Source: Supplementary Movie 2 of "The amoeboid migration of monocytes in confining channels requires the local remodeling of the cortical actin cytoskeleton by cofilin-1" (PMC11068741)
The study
The authors place THP-1 cells, a human acute monocytic leukemia line used as a model for monocytes, in narrow microchannels that imitate the confinement of the microvasculature. They film the cells and test what the actin cytoskeleton, its regulators and myosin contractility do in their movement.

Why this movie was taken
It is part of the basic description of cells with no knockdown or drug treatment mentioned. One THP-1 monocyte-like cell expresses the regulatory light chain of myosin tagged with EGFP (RLC-EGFP); brighter grey means more tagged RLC. Single greyscale fluorescence panel, with the channel running vertically. The PDMS channel is coated with VCAM-1 (1 µg/mL) and is 3 µm high, 8 µm wide and 100 µm long. High-resolution live imaging on a DeltaVision microscope. The printed clock runs from 0 to 300 min over 61 frames, so about 5 min per frame. No scale bar is visible; the 8 µm channel width can serve as a rough guide.

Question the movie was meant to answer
How is myosin RLC distributed in a confined cell over time, and does its distribution bear any relation to cell shape or movement?

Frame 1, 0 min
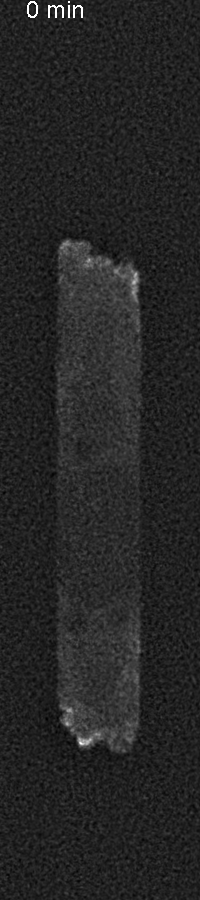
A THP-1 monocyte-like cell is squeezed into a channel that forces it into a plug about 8 µm wide and, judged against that width, roughly 50 µm long. It touches the VCAM-1-coated walls, which monocytes can bind through α4β1 integrin, so adhesion is possible here, although confined leukocytes can also move with little of it. Its motor is non-muscle myosin II, whose regulatory light chain, once phosphorylated by kinases such as ROCK or MLCK, lets the myosin assemble into filaments and pull on cortical actin. In other confined amoeboid cells, myosin gathered at one end contracts the cortex, defines the rear and can drive cortical flow or blebbing. RLC-EGFP shows where the light chain is, but not whether it is phosphorylated or pulling. The movie asks whether it stays evenly spread or concentrates at one end, and whether that precedes changes in shape or direction.

At the start the cell has no obvious front or rear. Light chain is dim and diffuse through the long body, with small bright patches at both ends, slightly stronger at the lower one. Both ends are ragged with small lobes, probably blebs or ruffles over a locally contractile cortex. A single frame cannot show whether the cell is moving.

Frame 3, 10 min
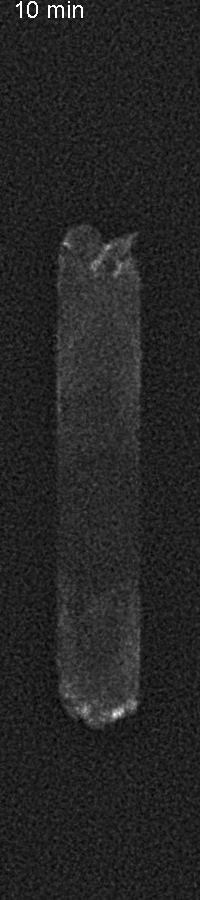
The monocyte is already travelling toward its upper end. Over 10 min the lower end draws in about 2.4 µm in two similar steps, the upper end gains about 1.5 to 2 µm, and a dimmer mid-cell zone, probably the nucleus excluding light chain, shifts about 2 µm the same way. The whole body therefore moves, so the lower end is acting as a rear, although when that polarity arose is not shown. The rear's ragged lobes give way to a smoother, rounded cap. Light chain patches persist there but shift along the rim, which fits myosin filaments repeatedly assembling and tightening the cortex, though the tag cannot show force directly.

At the upper end, first one side protrudes as the other draws back, then a round, dim lobe swells on the side that had retreated. Light chain is sparse in that lobe and brighter in streaks at the base of the pointed protrusion beside it. The round lobe is probably a bleb, pushed out by internal pressure; blebs in other cells grow within tens of seconds (PMC9337749), so 5 min sampling is too slow to follow it. Myosin was already at both ends, so it is unclear whether it set this asymmetry.

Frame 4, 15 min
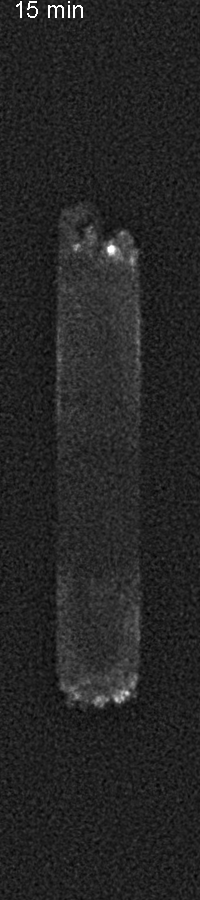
The monocyte keeps moving toward its upper end. The lower end draws in about 1.5 µm, only slightly faster than before, the probable nucleus follows by a similar amount, and the upper lobe advances about 2 µm, so cell length hardly changes.

Light chain now lines more of the lower rim in separate clusters, consistent with cortical myosin contracting a rear. That rim is flatter and knobbly again, so the smooth cap was brief.

Myosin does not simply mark the rear, however: the brightest compact spot is now at the base of the upper end's shorter lobe, where the pointed protrusion has become blunt. That may be local contraction pulling it back. The neighbouring lobe, dim before, has extended and now contains light chain patches, as expected if actomyosin cortex is rebuilding inside a bleb. Without an actin or membrane marker, a folded ruffle remains possible.

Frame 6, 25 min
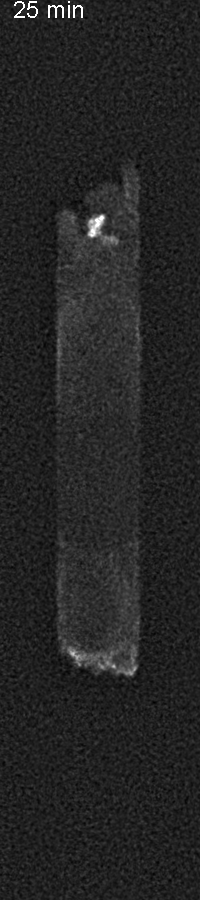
The monocyte keeps moving toward its upper end, where the leading protrusion switches sides. The previously leading lobe stalls and narrows, while its neighbour first extends slightly. By 25 min that neighbouring side has a broad, dim lobe and a finger along the channel wall reaching about 4 µm past the old front. The rear follows, drawing in about 1 µm and then 2 µm, more on one side, leaving it slanted. Light chain still lines it, consistent with sustained cortical contraction.

At the front, the compact spot breaks into weaker patches by 20 min, then a larger, brighter cluster appears in the cleft, with a fainter arm at the base of the new protrusion. The light chain-poor protrusion beyond it may be a bleb that outran its old cortex; actin-driven growth could also produce it. The cluster could be contracting the cleft or be folded cortex. My earlier idea that the 15 min spot was retracting its lobe is weakened, because that side subsequently advanced.

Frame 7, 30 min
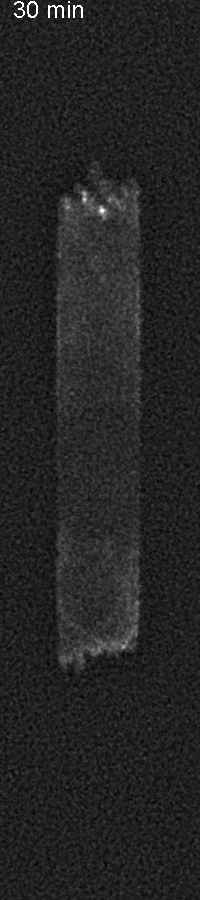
The monocyte evens out its front while its rear keeps drawing in, now on the opposite side. The wall-hugging finger withdraws about 2 µm, while the lobe across from it and the dim region between them each advance roughly 1.5 to 2 µm, filling the cleft. The farthest point of the front therefore gains almost nothing, and protrusion is spread among several small lobes.

The large light chain cluster breaks up as the cleft fills, leaving one compact spot and several weaker patches. This fits contractile cortex disassembling and letting the membrane move forward, or a fold opening out; at 5 min sampling the order is unknown.

At the rear, the side that had lagged retracts about 2.5 µm while the other pushes out small lobes, reversing the slant. Light chain lines the retracted side and its corner, though more dimly than before, so contraction probably alternates across the rear, with pressure perhaps forcing blebs out opposite.

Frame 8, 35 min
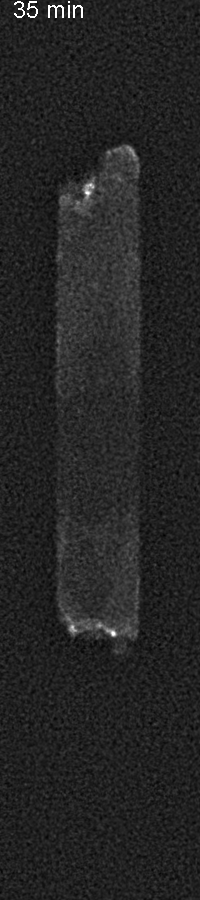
The monocyte now favours one side of its front for protrusion while its rear levels out. Along one wall, a smooth, rounded lobe advances about 3.5 to 4 µm. The small dim lobe at mid-front has gone and the opposite shoulder gains only about 1 µm, less than the roughly 2 µm shift of the cell body, so the farthest point gains under 2 µm. A thin light chain rim outlines the new lobe's tip, fitting a bleb that has already rebuilt an actomyosin cortex, though 5 min sampling misses how it grew. The brightest front cluster sits in the notch beside the lobe, where it may be restraining the membrane or holding a fold.

At the rear, the side that had pushed out lobes retracts about 3 µm, the middle about 1.5 to 2 µm and the far corner under 1 µm, largely levelling the slant and supporting alternating contraction. Light chain brightens along a slightly concave edge with two strong foci, probably contracting cortex. A dim lobe beyond the focus nearer the far corner may be a bleb squeezed through weakened cortex.

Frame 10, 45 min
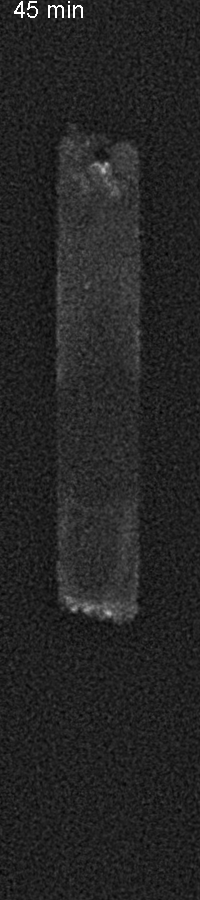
The monocyte pauses for about 5 min, then advances again at both ends. By 40 min its rear has gained almost nothing on average and the probable nucleus has not moved. The two strong light chain foci have dispersed, and a bulge about 2.5 µm wide swells backward beside the site of one of them, while the dim lobe near the other has gone. The bulge's dim interior and thin light chain rim fit a bleb forced through weakened cortex and then re-lined with actomyosin; in Dictyostelium, myosin clusters accompany cortex rupture and blebbing (PMC9037949). By 45 min it is gone, light chain has regathered into a thicker band of clusters, and the rear has drawn in about 3 µm on the bleb's side and 1 µm on the other. Cortical contraction probably reabsorbed the bleb, but strong foci alone do not predict retraction, since those at 35 min preceded the pause.

At the front, the one-sided protrusion I described was brief: that lobe becomes ragged and shrinks by nearly 1 µm, while the opposite shoulder advances about 1 to 1.5 µm and then roughly 4 µm to take the lead. The main light chain cluster stays at the base of the cleft between them, either contracting it or marking folded cortex.

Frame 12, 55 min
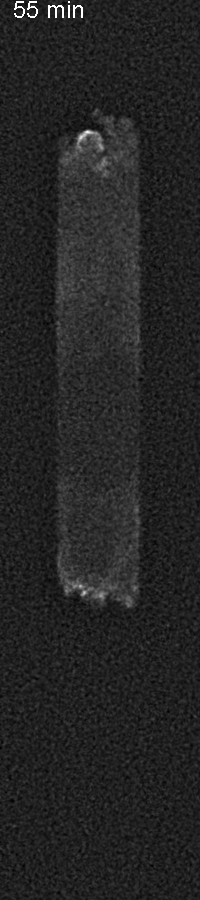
The monocyte pauses again, then advances at both ends, and the front gives the clearest sign yet of a bleb lined with myosin. Where light chain had clustered in the cleft, a small dim bulge sits between bright spots by 50 min. By 55 min a dome about 2.5 µm wide projects there, outlined by a nearly continuous light chain rim. This fits a bleb pushed out by pressure whose actomyosin cortex has reassembled, so the cluster did not simply hold the cleft back.

The leading side also switches. The previously leading shoulder withdraws about 1 to 1.5 µm, spread over both intervals, while the opposite side advances roughly 2 µm in two steps. Its light chain patches at 50 min have faded by 55 min, so they did not predict retraction.

The rear barely moves at first, as a smooth, thin-rimmed lobe, probably another bleb, rounds out beside a light chain-rich notch. It then draws in by 1.5 to 2 µm as the lobe collapses, repeating the pause-and-retraction sequence around 40 min.

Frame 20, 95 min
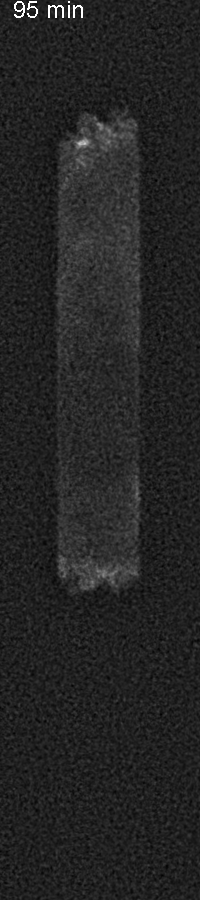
The monocyte has nearly stalled while both ends remain active. Over 40 min its front makes almost no net gain and its rear draws in only about 1 to 1.5 µm, so the earlier steady advance was not lasting polarity.

At the front, the myosin-lined dome is gone by 60 min, leaving light chain patches across the end with dim lobes beyond. At 75 min a narrow, folded, light chain-poor protrusion reaches about 3 µm past the previous front, but by 80 min it has withdrawn, leaving compact lobes rich in light chain. Actomyosin assembly probably helped retract it, though a collapsing ruffle would look similar.

At the rear, one side has drawn in by 65 min; by 70 min the slant reverses, as that side swells back nearly 3 µm into a lobe and the other retracts about 2 µm. The rear then levels, rounds into a smoother, light chain-lined cap by 85 to 90 min, and turns ragged again. Light chain stays more abundant at the rear than at the front through this stall, so losing rear myosin does not explain it. Opposing contractions may partly cancel, or protrusions may lack the grip needed to move the body.

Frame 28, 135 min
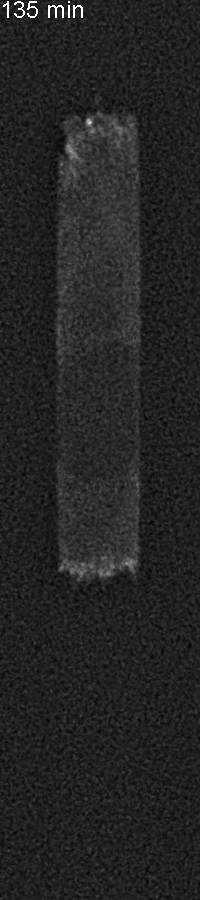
The monocyte stays nearly stalled: its ends and probable nucleus creep forward about 1 µm by 120 min, then slip most of the way back by 130 min, leaving a net rear gain of about 1 µm. The front meanwhile keeps rebuilding. It evens out by 100 min, then one shoulder falls behind, carrying a compact light chain spot. By 115 min that same side has sent a light chain-poor lobe about 4 µm forward, with a bright ring about 2 µm across at its base. The ring fits a small bleb re-lined with actomyosin, although a folded membrane or an internalised vesicle could look similar. It opens into a hook by 120 min. Clusters then gather across the cleft by 130 min, and by 135 min the lobe has drawn back about 1.5 µm, leaving a more level front. Light chain therefore appears beside both extension and withdrawal.

The rear retracts unevenly, levels by 115 min and partly re-extends by 130 min, ending as a flat, light chain-lined edge. Contraction there probably persists, but too little net protrusion follows at the front to move the body. The darker nuclear zone is now more distinct.

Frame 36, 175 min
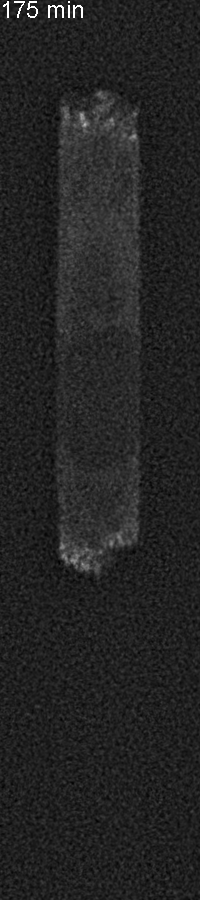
The monocyte resumes a slow advance, with both ends about 1.5 µm farther on and the probable nucleus shifted 1 to 1.5 µm the same way. By 150 min one side of the front sends a smooth, light chain-poor lobe about 4 µm along the wall, while the opposite shoulder draws back about 1.5 µm, its slope lined with light chain in separate clusters. This fits local contraction on one side with protrusion on the other. By 160 min the lobe has collapsed into dim remnants around a dark gap with one bright spot, perhaps compacted cortex or folded membrane. Rounded, thin-rimmed lobes refill the front by 170 min, and clusters lie behind its edge at 175 min.

The rear gives the clearest case of alternating contraction: between 160 and 170 min its slant reverses as one side retracts nearly 4 µm and the other extends 2 to 3 µm. Light chain brightens along the retracted edge, though which came first is unresolved. By 175 min that side keeps a gain of about 2.5 µm over 40 min, the other only about 1 µm.

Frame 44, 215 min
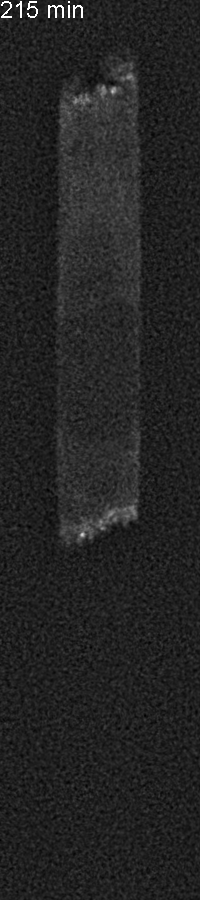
The monocyte keeps advancing, and more than half of the gain comes in one step between 195 and 200 min, when the rear, the probable nucleus and the front all move roughly 1.5 µm the same way. The whole body therefore moved, although a small stage shift along the channel cannot be excluded.

The leading side keeps switching. A light chain-poor lobe on one side at 190 min gives way to one along the opposite wall, which reaches several micrometres past the band by 200 min and has collapsed by 205 min. By 215 min the first side leads again. Light chain stays at the bases of these lobes and lines the slope where the other side retracts, fitting cortical contraction behind bleb-like or actin-driven protrusions.

The rear reverses its slant repeatedly. Between 210 and 215 min one side retracts about 2.5 µm as the other extends about 1.5 µm. Both sides carry light chain, so its presence alone does not show which will retract. At 195 and 215 min the retracted rear side matches the leading front side, possibly by coincidence.

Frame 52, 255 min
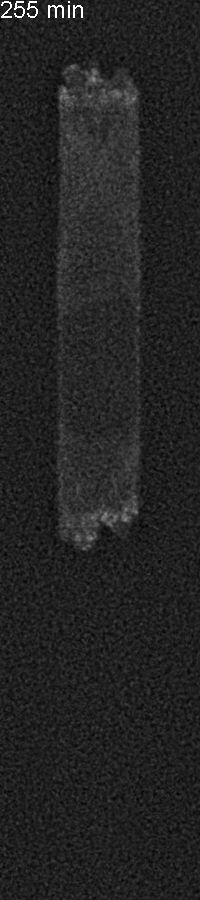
The monocyte stalls again, while both ends keep remodelling around a body and probable nucleus that barely shift. The rear makes no lasting gain. The side retracted at 215 min re-extends about 2 µm by 220 min, a notch opens mid-rear by 230 min, and at 235 min that gap has filled while a light chain ring about 2 µm across sits at the corner, perhaps a re-lined bleb or folded cortex. By 250 min a bright, arched band borders a dark hollow there, with a faint rim running backward along the wall. This could be a light chain-poor bleb or a thin trailing remnant, and it is gone by 255 min. The opposite side ends as a light chain-rich lobe protruding backward, so myosin enrichment again does not mean retraction.

At the front, the slant evens into a light chain-lined dome by 235 min. One side then extends 2 to 3 µm along the wall by 250 min, already containing light chain, and mostly withdraws by 255 min. Actomyosin probably drives this turnover at both ends without a sustained imbalance to move the cell.

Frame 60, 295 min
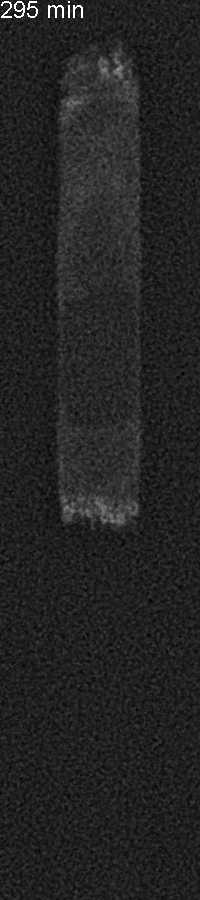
The monocyte stays nearly stalled, with two brief forward shifts. At 260 min both ends and the probable nucleus move forward about 1 to 1.5 µm, but most of this is lost by 265 min. At 295 min they shift forward again by a similar amount. Either could include a small stage shift along the channel, and one interval cannot establish sustained movement.

The rear's backward lobe retracts about 2.5 µm by 260 min, partly with the body, leaving a light chain-rich edge. Its earlier enrichment may therefore have preceded contraction, so 255 min was a weaker counterexample than I suggested. On the opposite side a dim lobe bulges backward at 265 min and retracts about 2 µm by 270 min, leaving strong foci. Those foci in turn precede another dim lobe there at 275 min, perhaps a bleb through ruptured cortex. A light chain-rich central lobe at 290 min then draws in, leaving a flat, densely lined rear.

At the front, a rounded lobe and a neighbouring finger extend at 260 min and have mostly collapsed by 270 min. One shoulder retracts about 3 µm by 275 min, with bright clusters along its slope, then refills. By 295 min a broad, dim lobe extends beyond a remnant of the old band, fitting a bleb or ruffle outrunning contractile cortex.

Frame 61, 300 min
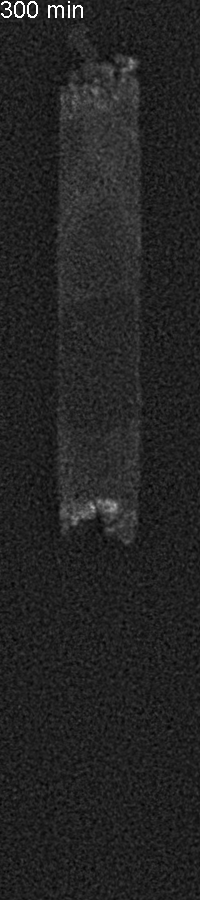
The monocyte does not build on the shift at 295 min: its rear re-extends along both walls, the middle of its front withdraws and the probable nucleus slips back slightly. The forward shift was probably another brief fluctuation.

At the rear, the flat, lined edge breaks into two corners reaching roughly 1 to 1.5 µm backward around a central notch. Light chain condenses into bright clusters along the notch's roof, including a ring about 2 µm across, while the corners are mostly dim. Actomyosin is probably contracting the middle as pressure pushes bleb-like lobes out beside it, although folded cortex or an internalised vesicle could also produce the ring.

At the front, one shoulder withdraws over 2 µm behind light chain clusters, leaving a faint, narrow finger beyond them, while the opposite corner extends nearly 2 µm and carries a bright spot.

Over 300 min, light chain thus concentrated at both ends, more at the rear than at the front in nearly every frame. Within each end the side that had just withdrawn tended to be brighter, but the brighter side was not the one that retracted next. Enrichment therefore accompanied or followed local withdrawal and did not by itself predict retraction or direction.

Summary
The THP-1 cell fills the channel as a plug nearly 50 µm long, whose two ends remodel continually while its body changes little. Actomyosin cortex probably contracts at each end, while pressure-driven blebs or actin-driven ruffles push out beside it. The cell moves when rear retraction and front protrusion are matched. At 0 min light chain patches marked both ends and neither was clearly the front, but by 10 min both ends and the probable nucleus had already moved about 2 µm upward. By 55 min the cell had moved roughly 12 to 14 µm, with pauses near 40 and 50 min and a light chain-rimmed, bleb-like dome at the front.

Over the remaining 245 min the cell gained only about 6 to 7 µm, mainly around 150 to 200 min, although both ends stayed active. It shifted forward about 1 to 1.5 µm at 260 min and lost most of that by 265 min. The leading side of the front switched repeatedly, and the rear reversed its slant. At 300 min light chain clustered above a rear notch between two dim corners. The cell ended about 1.5 µm shorter.

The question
The movie answers distribution clearly, but the link to shape and movement only partly. Light chain was dim through the body and concentrated in changing clusters at both ends (0, 30, 55, 215 and 300 min). The ends were not equal: the rear held more in nearly every frame, typically about one and a half times as much as the front. It related to local shape, lining retracting edges, clefts and the bases of light chain-poor protrusions (25, 160 to 175 and 215 min), and rimming the dome at 55 min. At both ends the side that had just withdrawn tended to be brighter, but the brighter side was not the one that retracted next. Strong rear foci at 35 min preceded a pause, and rear enrichment did not fall when the cell slowed. Light chain thus accompanies or follows withdrawal and gives a modest rear bias, without predicting the next move. One cell, 5 min sampling and no phosphorylation or force readout leave cause and effect open; blebs elsewhere grow within tens of seconds (PMC9337749).

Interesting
The cell slowed about ninefold after the first hour, yet both ends kept remodelling. Opposing contractions may have cancelled, or grip may have been lost; light damage is also possible, although a LifeAct-labelled cell from the same study, also imaged every 5 min, kept advancing for 265 min. The slowdown is clear, its cause is not. Testing would need lower light exposure, varied VCAM-1 and integrin block, with traction measurements.

The rear reversed its slant as one side retracted and the other extended (30, 65 to 70, 160 to 170 and 210 to 215 min). Contraction on one side may raise pressure that pushes out the other. The reversals are clear; the two sides' opposing motion is only a weak tendency over the later movie, and the coupling is a guess. The front's slant showed no overall relation to the rear's. Imaging every few seconds with a RhoA activity sensor, plus local myosin inhibition, could test it.

Light chain rings about 2 µm across appeared at both ends (115, 235 and 300 min). They could be re-lined blebs, folded cortex or internalised vesicles, and I cannot tell which. Membrane and actin markers, fast volumetric imaging and a fluid-phase dye could separate these.

